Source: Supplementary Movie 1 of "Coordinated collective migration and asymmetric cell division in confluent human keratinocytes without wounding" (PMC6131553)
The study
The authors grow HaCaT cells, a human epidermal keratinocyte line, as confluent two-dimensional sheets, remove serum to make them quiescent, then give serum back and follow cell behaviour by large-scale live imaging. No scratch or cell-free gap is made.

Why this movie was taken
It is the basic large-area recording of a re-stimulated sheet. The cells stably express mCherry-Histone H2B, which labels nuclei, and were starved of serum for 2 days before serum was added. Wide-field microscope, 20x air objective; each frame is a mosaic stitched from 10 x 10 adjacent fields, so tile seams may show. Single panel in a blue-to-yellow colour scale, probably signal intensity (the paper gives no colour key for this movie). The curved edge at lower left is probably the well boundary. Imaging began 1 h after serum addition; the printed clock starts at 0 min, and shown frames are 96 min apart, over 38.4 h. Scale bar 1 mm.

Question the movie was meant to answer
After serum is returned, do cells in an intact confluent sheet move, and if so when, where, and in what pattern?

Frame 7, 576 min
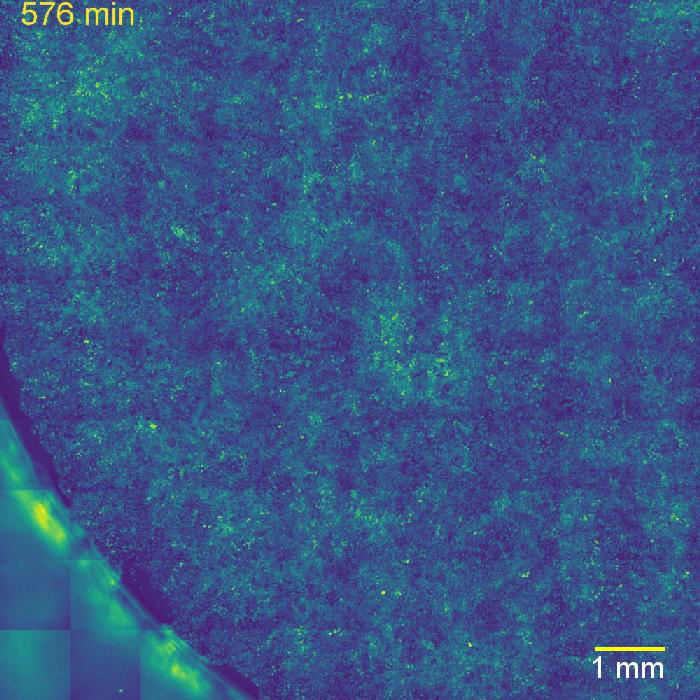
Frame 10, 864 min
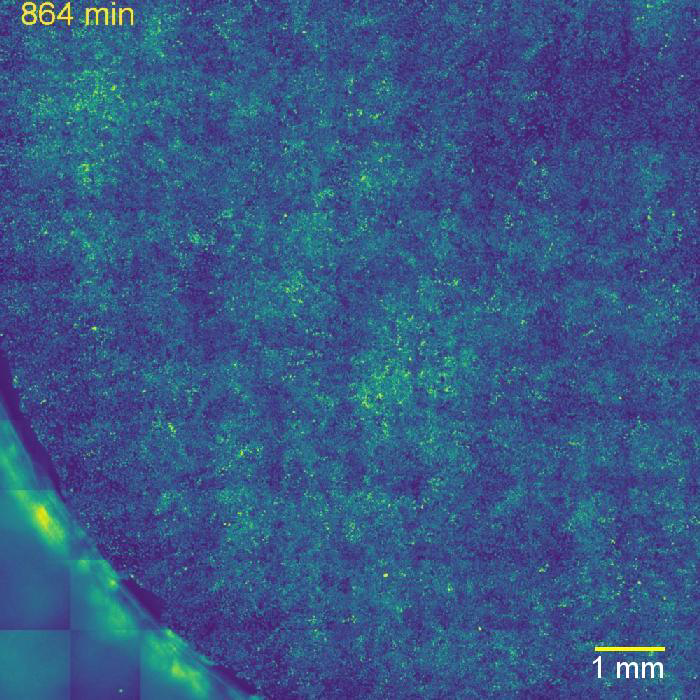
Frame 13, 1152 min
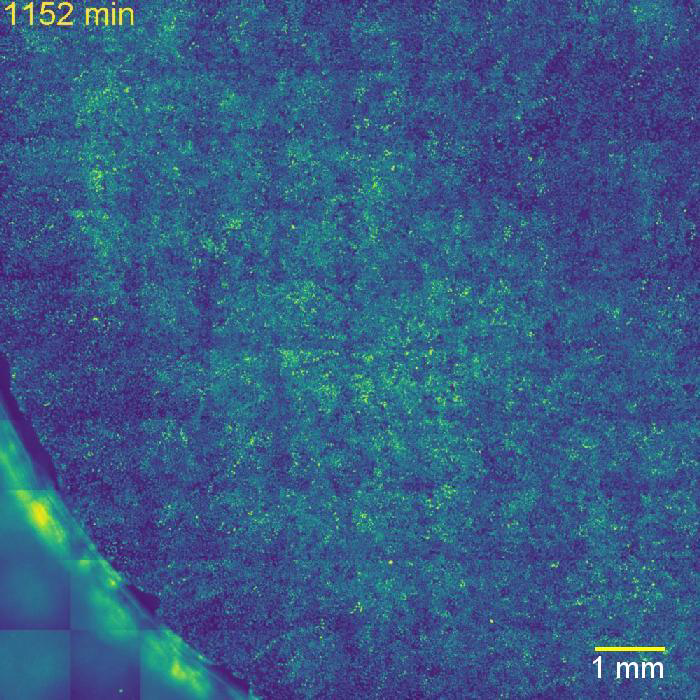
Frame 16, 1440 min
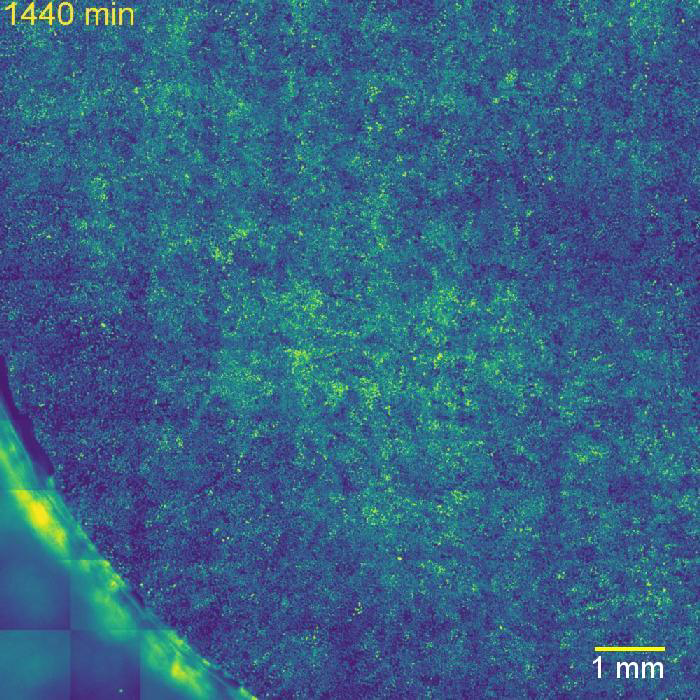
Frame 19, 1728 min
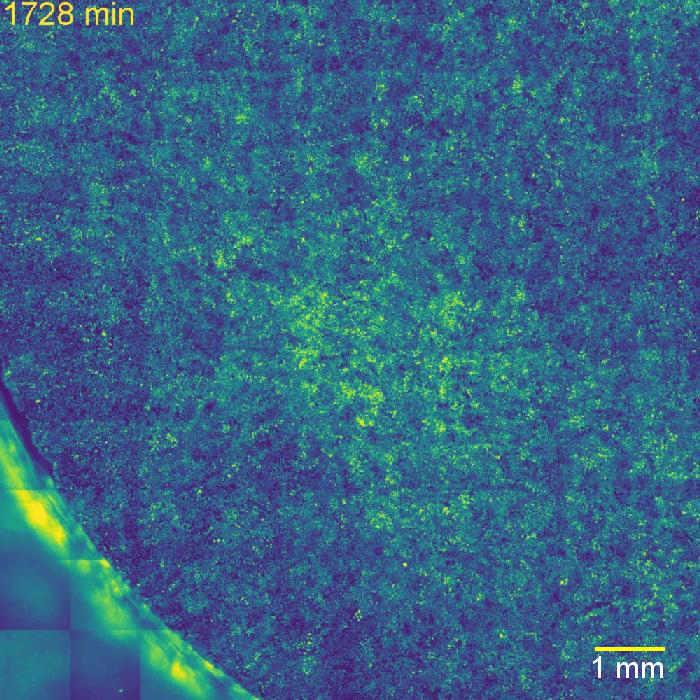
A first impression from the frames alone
The sheet's flow reverses region by region, not all at once. Seen, per the frame-by-frame notes: cells 1-3 mm from the wall swing from inward to along the wall and then outward between about 1056 and 1440 min, and cells below the centre turn away. Cells above the centre still approach it through 1440 min. Speed near the turn stays above about 20 µm/h, so the cells redirect without halting. Inference: a uniform loss of serum drive should slow all regions without turning some first, so a mechanical cue such as crowding, recoil of the stretched rim or polarity realignment probably spreads through the sheet. Late reversal is reported in other HaCaT sheets (PMC11023523); the regional staggering seen here is the less explained part.

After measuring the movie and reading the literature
Skin-cell sheet turns back, starting near the wall
In one keratinocyte sheet given back its serum, cells first flow inward from the dish wall and later turn outward, and in six of eight measured wall sectors the turn comes first near the wall and then farther in, advancing about a quarter of a millimetre per hour.

First, the limits: this is one sheet sampled every 96 min. Replicates, the 4-min data, a gap-free rim and force or polarity maps were not available, so the order of events is measured and its cause is not.

After serum returns, tissue near the dish wall streams inward at about 45-55 µm/h, slows and finally moves outward. Velocimetry on all 24 frame pairs confirms that the turn comes region by region. Within 3.4 mm of the wall 409 of 411 inflow sites reverse. Median turn time rises from 891 min beside the wall to 1626 min at 3.7 mm. Six of eight wall sectors (407 of 502 sites) show this wall-first order, at 181-304 µm/h; two (95 sites) turn almost together. The median peak outward speed of cells is 21-33 µm/h within 3.4 mm, so the turn outruns them. Tissue below the image centre turns at about 1250 min; tissue above it still approaches until about 1700.

Two details need correction. The image centre is not the well centre. 'Without halting' holds at about 1-3 mm; beside the wall and beyond 3.4 mm the median minimum speed falls to 9-11 µm/h.

Drift, rigid rotation and uniform loss of drive are excluded. Of the reader's candidates, crowding fits poorly as the trigger: the turn starts where the sheet has thinned to about 0.7 of its initial density and advances toward tissue at about 1.3. I favour a turn started at the rim and relayed inland by pull and alignment, but that is inference. Cell-free crescents at the wall refill as the turn begins, yet they existed from frame 1 and do not predict which sector turns first. A fading inward drive plus a fixed recoil, with no propagation, matches turn times to about 3.25 mm and fails only farther in. Beyond 2.8 mm the turn overlaps the mitotic rise.

The source paper plots the behaviour without comment in the passages read: Fig 1a shows an outward-coloured wall band widening from 16 to 32 h. The same group later reported late reversal in smaller wells (PMC11023523). Edge-started waves are known in expanding or wounded sheets (PMC5990758; PMC4109844). What I did not find in print is turn time against wall distance and its speed. Movies 2 and 3 cannot test it.

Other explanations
(a) Additive superposition: fading inward drive plus fixed outward recoil, no propagation. About 35%. For: in the 0-60° kymograph two separable modes hold 96.7% of variance and give crossings close to those seen to 3.25 mm (1589 vs 1602 min). Against: they stall farther in (1585, 1574 vs observed 1694, 1752 min at 3.55, 3.85 mm), and time of peak outward flow shifts from 1200 to 1968 min with distance. Not excluded.

(b) Crowding as the trigger, starting inland and spreading to the wall. About 10%. Against: the turn starts in thin rim tissue and moves toward dense tissue. A density gradient may still set the outward direction: inward speed was lowest where the gradient was steepest at 816-1008 min (rho -0.90, -0.76), but the relation inverts by 1392-1584 min (+0.66, +0.54).

(c) Uniform loss of drive alone: refuted; one shared time course gives a single crossing time (1394 min).

(d) Rigid rotation or drift: refuted; rotation adds at most 1% of variance over translation; wall static.

(e) Seams, display scaling or aliasing: unlikely; well-separated correlation peaks, vectors smooth across tile borders.

(f) Takeover by a neighbouring flow domain through alignment: plausible in the 60-80° sectors, where all sites turn one way with tangential speed 30-38 µm/h; not separately tested.

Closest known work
PMC11023523 (opened, keyword passages and legends, figures not seen) is the nearest: same group, cells and assay in 7-mm wells. Same: flow to the well centre, radial density gradient, then late reversal outward (14.5 vs 41.1 h), attributed to density build-up and vortex-antivortex pairs. Different: no turn time against wall distance, front or front speed in the passages read. What is left as new is only that wall-first order and its speed.

PMC9371707 (opened, keyword passages): same system; edge-to-centre flow, thin edges, thick centre, stagnation. No reversal front in the passages read.

PMC5990758 (opened, keyword passages): velocity waves run backward from a free edge at about 10 µm/min, explained by delayed strain-polarity coupling; here 3-5 µm/min. Different: free edge, periodic, reversal only in the moving frame.

PMC4109844 (opened, keyword passages): backward waves of stretching then directionality in wounded sheets; no prior inward phase.

PMC7235313 (abstract opening only): modelled polarisation wave from a leading edge.

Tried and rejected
Rejected: uniform slowing, rigid rotation, drift, and division as the trigger of the first turns. Local density gradient as sole driver: its relation to inward speed inverts between 1008 and 1392 min, and tissue behind the front flows outward with almost no gradient. Gap location as predictor of turn time: no clear match by sector. Handedness from the one-sided turning (83-100% of sites in each sector): not claimed, one sheet. Movies 2 and 3 cannot show a front. Corrected from the first draft: 409, not 410, of 411 sites reversed.

